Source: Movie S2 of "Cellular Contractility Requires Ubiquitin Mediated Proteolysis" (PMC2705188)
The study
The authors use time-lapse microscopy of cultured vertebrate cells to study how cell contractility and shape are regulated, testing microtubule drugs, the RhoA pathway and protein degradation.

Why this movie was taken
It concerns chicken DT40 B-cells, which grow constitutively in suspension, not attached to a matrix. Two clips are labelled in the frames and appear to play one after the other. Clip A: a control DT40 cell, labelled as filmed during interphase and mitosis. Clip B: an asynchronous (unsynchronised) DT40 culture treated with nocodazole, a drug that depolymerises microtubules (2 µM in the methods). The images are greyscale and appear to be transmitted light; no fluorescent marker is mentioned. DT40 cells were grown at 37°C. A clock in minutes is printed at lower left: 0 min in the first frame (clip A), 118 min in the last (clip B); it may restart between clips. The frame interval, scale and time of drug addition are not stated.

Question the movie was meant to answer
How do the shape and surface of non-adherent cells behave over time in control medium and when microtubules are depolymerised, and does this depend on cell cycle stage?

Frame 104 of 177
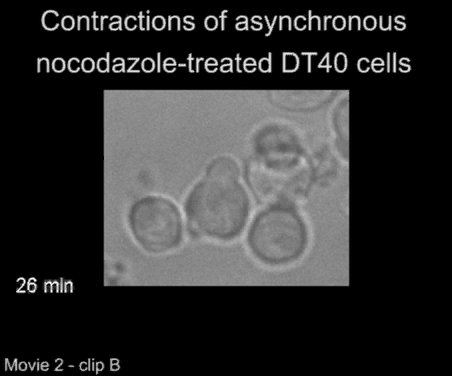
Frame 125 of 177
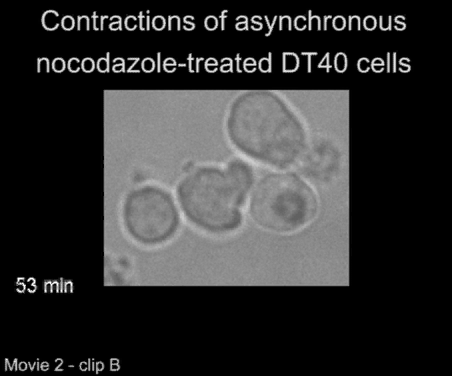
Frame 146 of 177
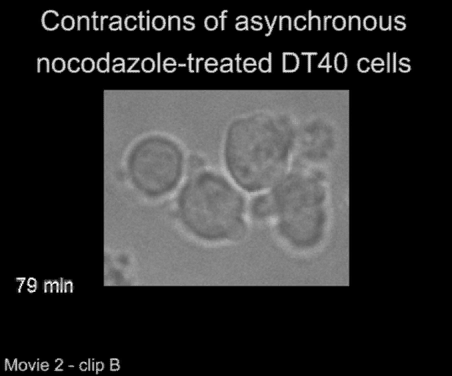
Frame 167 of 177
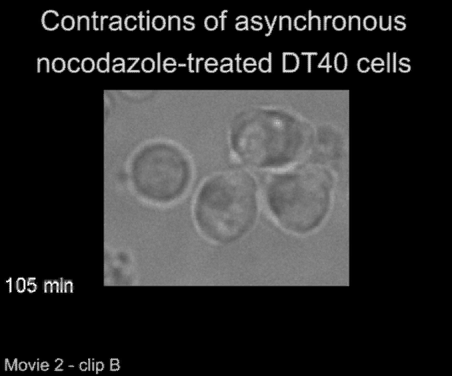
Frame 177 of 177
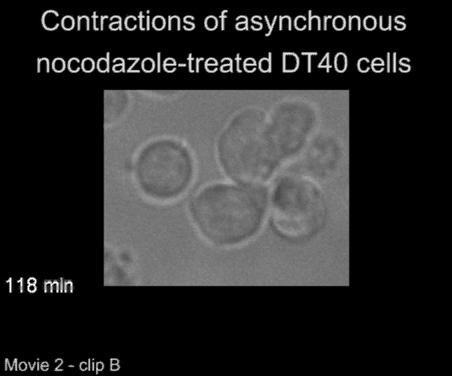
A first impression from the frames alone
Round states recur about every 6-10 min, suggesting a contractile oscillator. Seen, using times in the notes and sheets: the left cell is round near 58, 64, 71, 79, 89, 96-98, 104-105, 111-113 and 118 min, with collapsed or lobed shapes noted in most gaps. The middle cell re-rounded about every 5-7 min between 30 and 51 min. Neighbours are often in different phases. Established: cells and fragments with depolymerised microtubules can show periodic cortical contraction. Inference: each cell may run a relaxation oscillator with a similar intrinsic period (contraction, bulge, cortex rebuilding, re-rounding), and a reset step such as cortex turnover or RhoA feedback may set the pace. Sampling of just over a minute per frame could hide faster events, and regularity has not been tested statistically.

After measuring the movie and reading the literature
One drug-treated B cell pulses semi-regularly
In chicken B cells treated with a drug that dissolves microtubules, one of three cells measured collapsed into lobes and rounded up again about every 7 to 8 minutes, more regularly than chance, while the other two were irregular or at most weakly rhythmic, so a clock shared by all cells is not shown.

What came out against or could not be tested comes first. Regular recurrence is clear in only 1 of 3 cells scored, in one movie. The mechanism is untested, faster imaging is needed to exclude aliasing, and the control clip could not be segmented.

DT40 B cells in nocodazole repeatedly pinch into lobes and become spheres again. The first reader proposed that the left cell does this every 6-10 minutes and that each cell may run a contractile oscillator.

The observation holds for the left cell. Frames are 1.25 min apart. A ring-edge score gave 15 intervals between re-roundings, mean 7.4 min, CV about 0.28. In frames 129-177 the autocorrelation falls to -0.59 at 3.75 min and returns to 0.57 at 7.5 min. Random switching at the same rates typically gives CV 0.54 and is as regular as observed in 1% of runs or fewer. Because that window was chosen after viewing, I scanned windows and lags: p=0.0007. Against this, the periodogram is weak (p=0.15 whole clip, 0.048 late), and frames 83-128 show no period (p=0.22). Brightness, debris sharpness and frame shifts do not carry the rhythm.

The middle cell's short run of re-roundings near 30-51 min is real, but its intervals over the clip are as variable as random switching gives; its window-corrected test is marginal (p=0.046, not corrected for three cells). The lower-right cell shows no rhythm (p=0.69). Cells are not synchronised. A dark core inside a round outline in the right cell may be a constriction seen end-on, so events there may be undercounted (inference).

The best reading is RhoA/myosin-driven contraction with a recovery time, which makes one cell semi-regular without a precise clock. The paper supports the driver: ROCK or C3 inhibition stops DT40 contractions, and myosin and active RhoA sit at invaginations. The recovery step is inferred. A cycle near 1.07 min sampled every 1.25 min would also look like 7.5 min; runs of three round frames do not exclude this.

One S3 fibroblast at 1 min sampling shows no preferred interval; S4 is too slow.

The paper reports the contractions, but I found no timing in the parts read. The nearest paper opened already describes slow, possibly oscillatory, myosin-driven contractions of suspended fibroblasts. A lymphoblast precedent is remembered but was not retrieved. What remains is an interval measured in one DT40 cell: a new example of a known kind.

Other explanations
1. True relaxation oscillator with a similar period in every cell, about 12%. For: left cell late ACF 0.57; small bumps at 7.5 min in the middle (0.30) and right (0.16) cells; pooled surrogate p below 0.001 for the whole clip, driven mainly by the left cell. Against: clear in only 1 of 3 cells; two cells' CVs match random switching; pooled early half p=0.065.
2. Aliasing of a faster oscillation, about 15%. Sampling at 1.25 min cannot resolve periods below 2.5 min; about 1.07 min would appear as 7.5 min (inference). Against: the left cell stays round for three frames (160-162, 166-168, 172-174) with lobed runs of 2-3 frames between; a regular fast cycle could also alias into such runs, so this does not exclude it.
3. Memoryless random blebbing, about 6% for the left cell (p=0.003-0.010), but adequate by interval CV for the other two.
4. Tumbling or projection, about 5% as the main cause. A dark core within a pale round outline in the right cell (frames 123-138) may be a constriction seen end-on (inference), so outline scoring may hide events and rhythm there.
5. Focus, illumination or stage artefact: about 2%.

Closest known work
NEAREST OPENED: PMC4275901 (keyword passages). Suspended 3T3 fibroblasts held in optical traps show slow irregular fluctuations 'on the scale of minutes', 'possibly slow oscillations', one periodically contracting cell, and blebbistatin blocks contraction. Same: rounded, non-flattened cells with myosin-driven irregular-to-periodic contraction. Differs: 3T3 held by beads, and nocodazole did not change 0.1-10 Hz force. LEFT AS NEW: only a measured interval of about 7.5 min in one nocodazole-treated DT40 cell.
PMC2705188 (source, opened in part): same movie; no interval found.
PMC4807848 (keyword passages): mentions periodically protruding rounded cells and cites Salbreux 2007 and Paluch 2005 on shape oscillations. Paluch (PMC1366569) was not available; Salbreux was not tried.
PMC8982894 (abstract only): periodic cortical waves in mouse blastomeres.
Memory only: Bornens 1989 (periodic cortical activity in lymphoblasts without microtubules) and Pletjushkina 2001. Not found by search. If correct, Bornens is the direct precedent.

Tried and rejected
First ring-score run returned nothing, probably a timeout; re-run faster. Circle-only score penalised cells squeezed by neighbours, so an ellipse version was added. Periodogram test was weak: left p=0.15, middle 0.09, right 0.94 over the whole clip. Control clip A segmentation failed twice (a check captured the frame border; a check left most frames unsegmented or fragmented), so the control is judged only by eye. S3 showed no period. S4 is too slow. Upper-right cell not scored. Three paper lookups were unavailable.

